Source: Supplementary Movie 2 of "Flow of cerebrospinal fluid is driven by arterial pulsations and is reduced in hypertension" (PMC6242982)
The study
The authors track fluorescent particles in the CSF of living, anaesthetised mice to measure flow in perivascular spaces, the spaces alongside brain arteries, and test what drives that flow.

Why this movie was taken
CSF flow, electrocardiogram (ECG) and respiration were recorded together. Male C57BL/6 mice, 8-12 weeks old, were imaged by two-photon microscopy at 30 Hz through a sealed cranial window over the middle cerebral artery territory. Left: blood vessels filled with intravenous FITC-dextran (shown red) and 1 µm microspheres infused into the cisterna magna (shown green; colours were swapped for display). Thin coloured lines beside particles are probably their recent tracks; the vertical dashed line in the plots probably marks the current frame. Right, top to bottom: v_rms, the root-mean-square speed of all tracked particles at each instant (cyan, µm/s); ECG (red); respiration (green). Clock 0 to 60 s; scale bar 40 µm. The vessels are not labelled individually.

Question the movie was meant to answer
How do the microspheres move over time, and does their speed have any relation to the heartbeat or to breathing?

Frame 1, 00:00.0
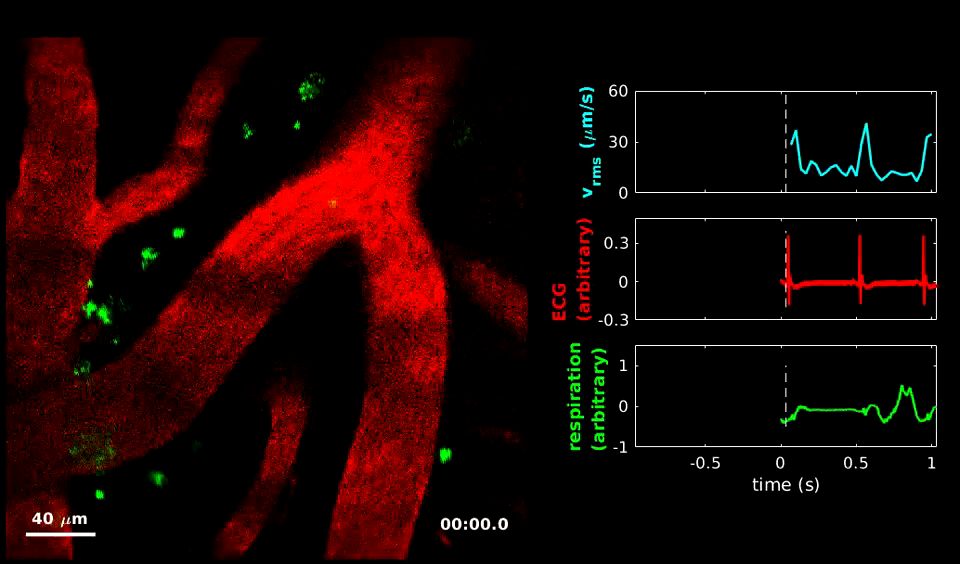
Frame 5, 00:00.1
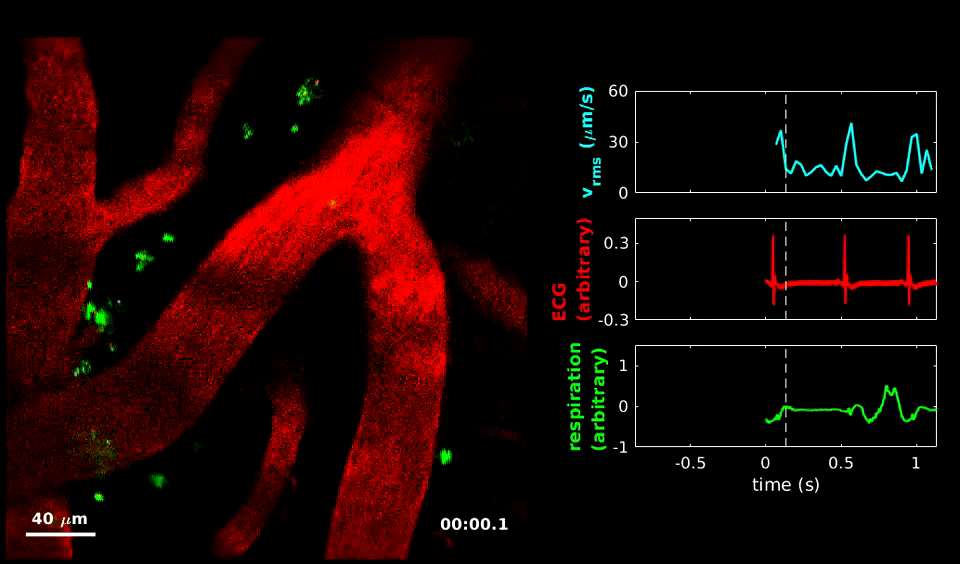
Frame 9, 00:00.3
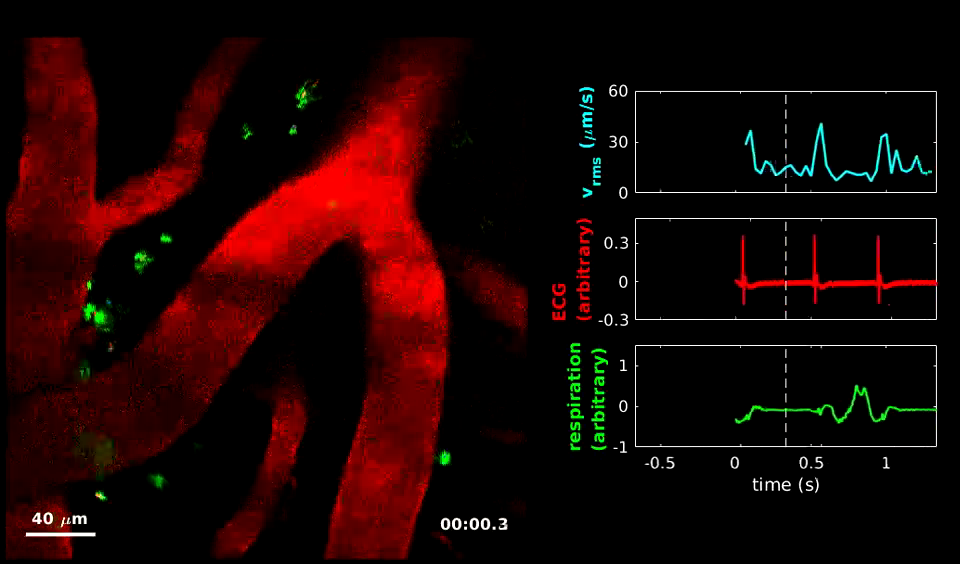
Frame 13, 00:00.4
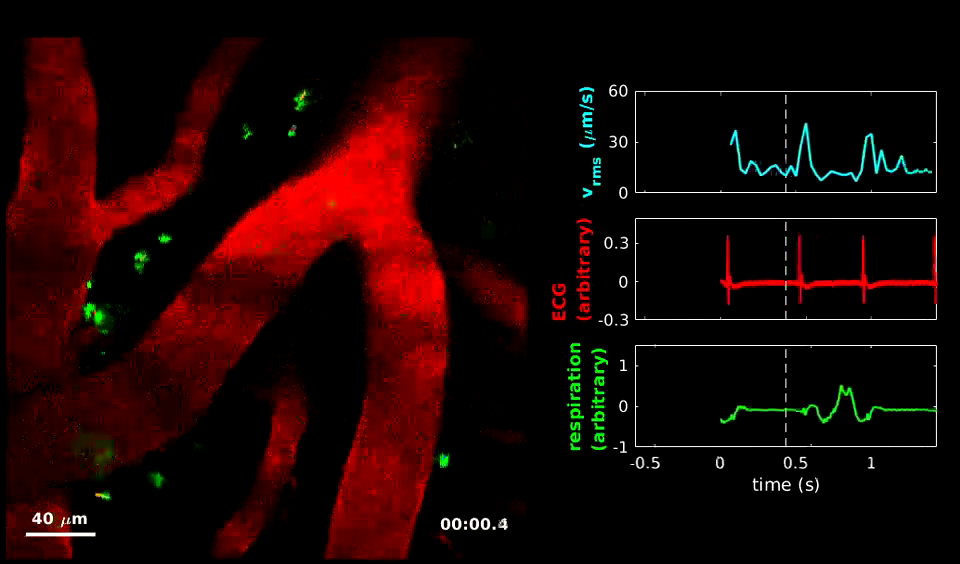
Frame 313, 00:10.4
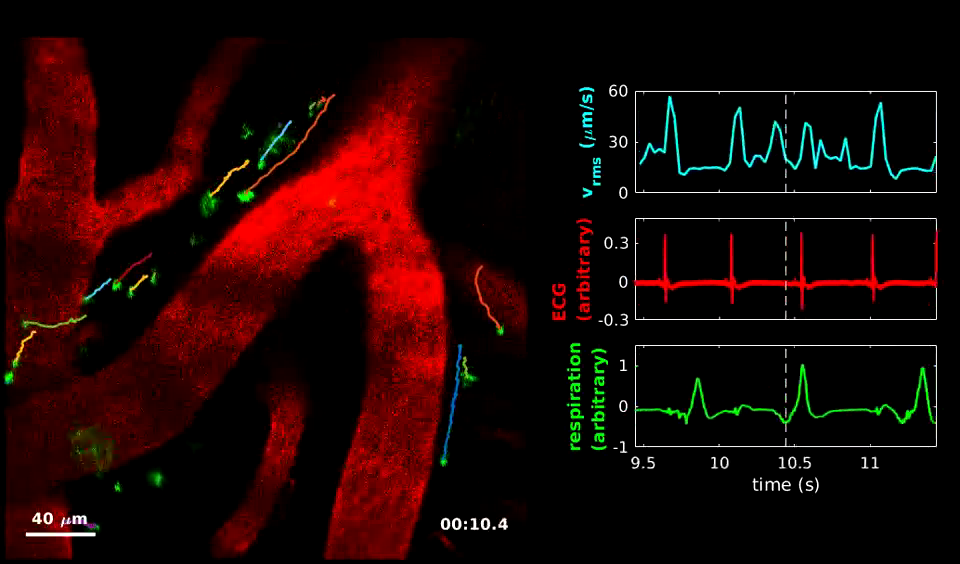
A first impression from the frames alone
The two daughter branches of one vessel carry CSF at different phases of the heartbeat. Frames: beads beside the left branch make nearly all their forward motion in the first 0.1-0.15 s after the R wave and then nearly stop. Beads beside the right branch are slowest at about 0.1-0.2 s and fastest late in the cycle and around the next beat; the notes found this in every ten-second block. Knowledge: an arterial pressure wave crosses a field this small in far less than one video frame, so travel time alone cannot explain a lag of this size. Inference: downstream resistance or compliance, a different lobe connection, or vessel displacement may shift the phase of each space. One spatially averaged v_rms hides this and could be misread as one synchronous pump.

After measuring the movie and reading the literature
Two sides of one artery pulse differently
In one fork of one anaesthetised mouse, brain fluid beside one branch jumps forward after each heartbeat, while fluid beside the other branch lacks that jump and flows fastest from late in one beat into the start of the next, although both sides are slowest at about the same moment.

In 1 of the 2 forks that could be tested, one mouse, the fluid spaces beside the two branches have different heartbeat waveforms. The second fork (Movie 3) shows no phase difference, and the cause was not tested in either.

I read 134 R waves from the ECG panel, tracked beads on both outer flanks, and fitted velocity against cardiac phase. Beside the left branch (134 moving track pieces) fluid jets at about 60 µm/s soon after the beat, reverses briefly, then creeps; two thirds of its transport takes about a fifth of the cycle. Beside the right branch (30 pieces) flow runs at 19-27 µm/s late in the cycle and through the next beat, and almost stops at 0.16-0.20 s. By first harmonic the right is earlier by 0.21 cycle (95% CI 0.18-0.24).

This is not a plain shift of one curve. Both sides are slowest in the same part of the cycle. The left has a jet that the right lacks, and the right has a late plateau that the left lacks. The result held in five of six time blocks; the long-track phases overlap slightly; and the gap shrinks down the right flank from 0.30 to 0.13 cycle.

Tissue motion is the obvious artefact. A nearby vein moves 0.33 µm along the vessel where 1.5 µm would be needed, and subtracting local references leaves the difference. The right artery's own lengthwise motion could not be measured. Drawn lines, raster timing and single tracks do not explain it.

Both branches widen together. Left flow follows wall speed (r = 0.87). Right flow does not (r = 0.01) but mirrors artery width (r = 0.96 with minus displacement). These correlations were chosen after the fact. I infer a more resistive, compliant load on the right. Bodily artery motion, which is large on the left, a different imaging depth or an unseen narrow point remain possible.

In Movie 3 at normal pressure the outer-left space pulses more strongly than the outer-right (26 against 10 µm/s), but in phase; the left space upstream shows no detectable pulse, so strength is not simply a property of the lobe. High pressure is aliased.

The paper shows time-averaged maps of this vessel and one field-averaged v_rms; its regional comparison is of another artery. A model that used this movie finds outlet phase shifts from resistance and compliance. What is left as new is the measured difference between two outer spaces. I found no report of it, in a limited search and with some figures unopened. More forks at higher frame rate, with both diameters, would settle it.

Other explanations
1. Tissue or image motion: rejected as main cause. 1.5 µm peak-to-peak along the vessel is needed on the right; the right-side vein moves 0.33 µm in y. Subtracting vein, crotch or a stuck bead gives right phase -0.05, -0.10, -0.09 and raises amplitude to 11-12 µm/s; left after subtraction is 0.13. Limit: no stuck bead inside the right space served as reference, and y motion of the right artery itself was not measurable. About 5%.
2. Few beads or mislinks: leave-one-out stable. The right side still has only 30 moving pieces. About 2%.
3. Pulse-wave delay: walls move together within about a bin. About 2%.
4. Retrograde squeezing on the right: predicts anti-correlation with wall velocity; measured r = 0.01. Not alone; as a contribution about 15%.
5. Gap opening and closing: 0.8 µm wall motion seems too small for a swing from 27 to 3 µm/s unless there is an unseen pinch point. About 13%.
6. Bodily (rigid) artery motion, which is large on the left, or different depth of the focal plane in each lobe: not excluded, about 23%.

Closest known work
Nearest: PMC7771676 (passages opened), a model of a branching perivascular space that used this Movie 2 for artery motion (at most 6 µm) and three sample beads. It says resistance and compliance at outlets damp pulses and phase-shift outlet flow, and that rigid motion makes flow complex. What is left as new: a measured waveform difference between two outer spaces of one fork in vivo, in one mouse.
PMC6242982 (source, opened): same movie; one field-averaged v_rms after the R wave.
PMC7979157 (passages opened): same group's data plus new infusion; spatially averaged v_rms peaks about 0.05 s after R; no side comparison in the passages read.
PMC11543763 (passages opened): network model; asymmetric branching gives net flow.
Search hits only, not opened: PMC12012223, PMC6833335, PMC10351203.

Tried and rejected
First tracking pass kept stuck beads and an over-linked right track: phases 0.16 and 0.94, right amplitude weaker. Drawn-line bias tested by bridging the lines: unchanged. Raster timing corrected. Left steps restricted to instants with right steps: 0.16. Slow/fast beads: left 0.17/0.15, right -0.09/-0.03. Positive control: the same fit recovers the sharp left jet and reversal. Movie 3 high pressure discarded as aliased, errors up to about 50 µm/s. Not done: respiration regression, source data at full 30 Hz, view of the remaining figures; budget spent. Five searches targeted timing or heterogeneity, titles and abstracts only; none showed a side-to-side phase difference.

